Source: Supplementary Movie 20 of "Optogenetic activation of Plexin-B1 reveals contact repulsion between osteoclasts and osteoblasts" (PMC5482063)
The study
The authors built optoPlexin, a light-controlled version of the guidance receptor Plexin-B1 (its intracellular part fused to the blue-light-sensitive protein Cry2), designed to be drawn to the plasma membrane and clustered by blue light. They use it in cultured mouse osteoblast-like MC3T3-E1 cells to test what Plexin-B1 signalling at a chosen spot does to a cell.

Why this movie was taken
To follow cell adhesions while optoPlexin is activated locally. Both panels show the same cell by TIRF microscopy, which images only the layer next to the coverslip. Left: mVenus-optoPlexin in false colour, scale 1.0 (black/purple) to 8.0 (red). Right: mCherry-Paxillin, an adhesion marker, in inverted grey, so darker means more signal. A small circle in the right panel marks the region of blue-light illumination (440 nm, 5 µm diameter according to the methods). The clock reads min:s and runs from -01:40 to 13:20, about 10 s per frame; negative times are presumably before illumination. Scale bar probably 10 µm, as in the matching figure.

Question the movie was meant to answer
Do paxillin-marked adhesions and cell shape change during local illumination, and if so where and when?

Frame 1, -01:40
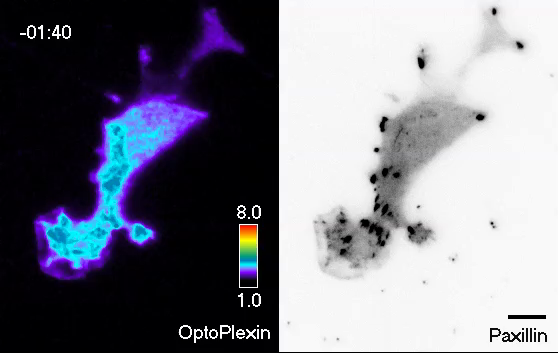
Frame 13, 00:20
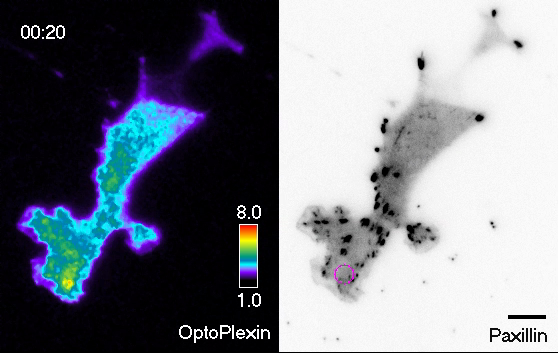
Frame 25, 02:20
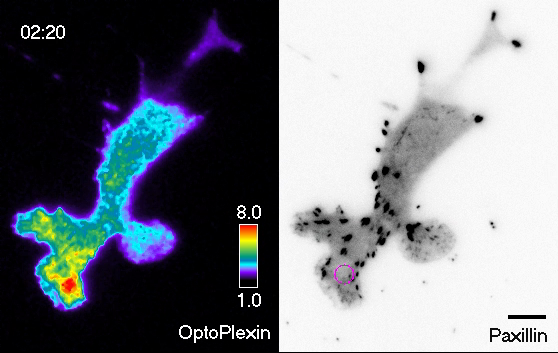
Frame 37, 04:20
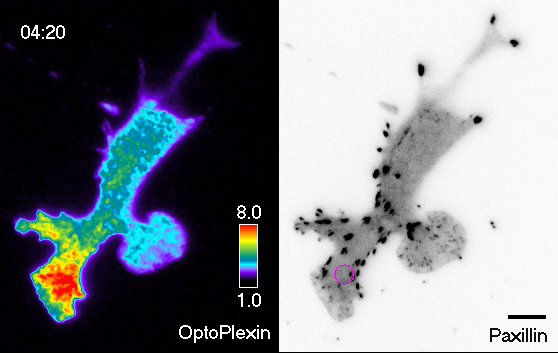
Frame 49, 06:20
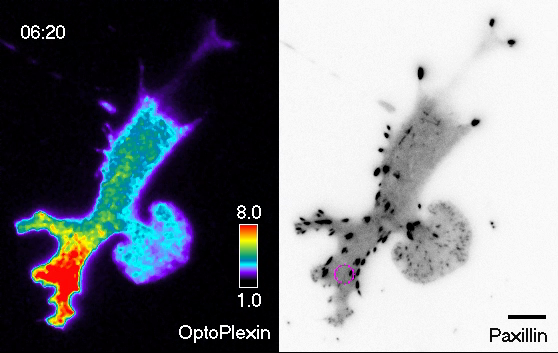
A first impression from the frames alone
A static bud starts sustained spreading within about one frame of light onset, before the illuminated arm changes visibly. Seen: the bud keeps its size through the dark baseline apart from a flickering veil, then spreads from about 00:00 and roughly doubles by 02:20. The illuminated arm does not collapse until after 04:20, so a cell squeezed by arm collapse cannot explain the start. Inference: either a fast signal or pressure change crosses about 15-20 µm in roughly 10 s, or the weak pre-light rise in optoPlexin had already primed the bud, or the timing is chance. If real, the earliest output of local plexin activation is protrusion elsewhere, not local retraction.

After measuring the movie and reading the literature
Far-side spreading began before the blue light
In the one cell filmed, a small side bud does spread steadily during local light activation of a guidance receptor, but part of its edge was already moving outward about 40 seconds before the light, so an instant response to light is not shown.

What is missing comes first. There is no mock-light, no-light or fast-frame record of this bud, so whether light caused its growth cannot be tested here. The following describes one bud in one cell.

The expansion is genuine. Area stays near 1,300 px through frame 10, reads 1,441 px at 00:00 and about doubles by 02:20; the optoPlexin panel agrees, and nearby debris does not drift.

The bud was not static before light. Its lower flank withdrew until -50 s, then advanced through the moment of illumination to +30 s. A single-break fit puts the start at -45 to -35 s at 8 of 8 thresholds in two channels, and the veil is visible in frames 8-10. The tip meanwhile pulled back, so total area stayed flat and then appeared to start at 00:00 (inference). This meets the first reader's own refutation criterion for the flank.

Some measurements speak the other way. Until frame 10 the flank had only about regained its earlier extent; 00:00 is the first value clearly outside baseline. Its speed rose from 0.09 to 0.14 px/s over the next 40 s, then it slipped back, averaging 0.08 px/s over 100 s. A light contribution at 00:00 is therefore unlikely but not excluded.

The arm was not quiet either. It lengthened throughout the dark period, and parts of its left edge withdrew within 40-70 s of light, one notch earlier. Only net illuminated-side area held, until after about 290 s, by when the bud had more than quadrupled. Net collapse cannot have started the growth, but 'protrusion elsewhere before any local retraction' is too strong.

Onset within one frame repeats clearly in 0 of 3 measured movies; movie 19 is mixed. Distal growth preceded net arm loss in 2 of 3 (movies 11 and 19), and in movie 11 it began before light; movie 16 was reversed. These areas may be biased by optoPlexin brightening.

The paper shows this bud as an induced protrusion from 0 min (Fig. 9c,d), says protrusions follow retraction by 75 s, and allows enhancement of existing ones, which fits this cell. Its Fig. 4d plots retraction first in 11 cells. Its 50-um circle includes part of this bud and would hide retraction here. Protrusion before separation is known in neural crest, and long-range Rho-to-Rac activation in HL-60 cells.

Conclusion: real growth, with an edge already moving before the light; a light-triggered start within one frame is not supported.

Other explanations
1) Fast long-range signal or pressure at light onset: for it, the first clear excess and the tip turnaround fall at 00:00 and flank speed is briefly higher. Against it, the flank advance began earlier and 0 of 3 other movies clearly repeat it. Whether frame 11 precedes or follows its 50 ms pulse is not stated; spot optoPlexin rose 3.36 to 3.92 there, but also 2.06 to 2.75 at frame 6 without the circle. About 0.12. 
2) Weak pre-light activation primed the bud: bud core flat (3.45 to 3.38), but soma 2.95 to 3.34 and neck 3.27 to 3.48 rise; spot rise 1.57 to 3.36 is mainly the arm moving in. Imaging at 514 nm is barely absorbed by Cry2 (established knowledge). About 0.1. 
3) Squeezing by net arm collapse: cannot start it, since net illuminated-side area had not fallen; local left-edge withdrawal at 40-70 s follows the bud's start. 
4) Drift or threshold artefact: rejected by fixed debris, two channels and eight thresholds.

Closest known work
Nearest: PMC5482063 (opened), same cell, distal protrusion reported; differs in giving retraction first and showing no pre-light edge motion. PMC4552721 (opened): neural crest protrusions form away from the contact before junction breakdown; cell collisions, not plexin light activation. PMC13279283 (opened): opto-Rho gives Rac activation and blebs at the opposite end via cortical flow; HL-60 cells. PMC5863766 (opened): Dictyostelium leaving a repellent retract the rear first; opposite order. PMC12113259 (opened): opto-PRG protrusion or retraction at the activated site. PMC10724141: search result only. Left as new: only the measurement that this bud's lower flank moved before the light.

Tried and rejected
Total bud area as the onset measure: opposite movements of tip and flank partly cancel. Drift and threshold artefacts: rejected. Spot optoPlexin as proof that frame 11 follows the first pulse: inconclusive; at the circle's first frame movie 11 jumps 3.57 to 4.46 but movie 19 only 2.42 to 2.48. Areas in other movies use hand-placed fixed boxes on the optoPlexin channel, so onsets there are approximate. Movies 12 and 13: viewed, bud onset not measured.

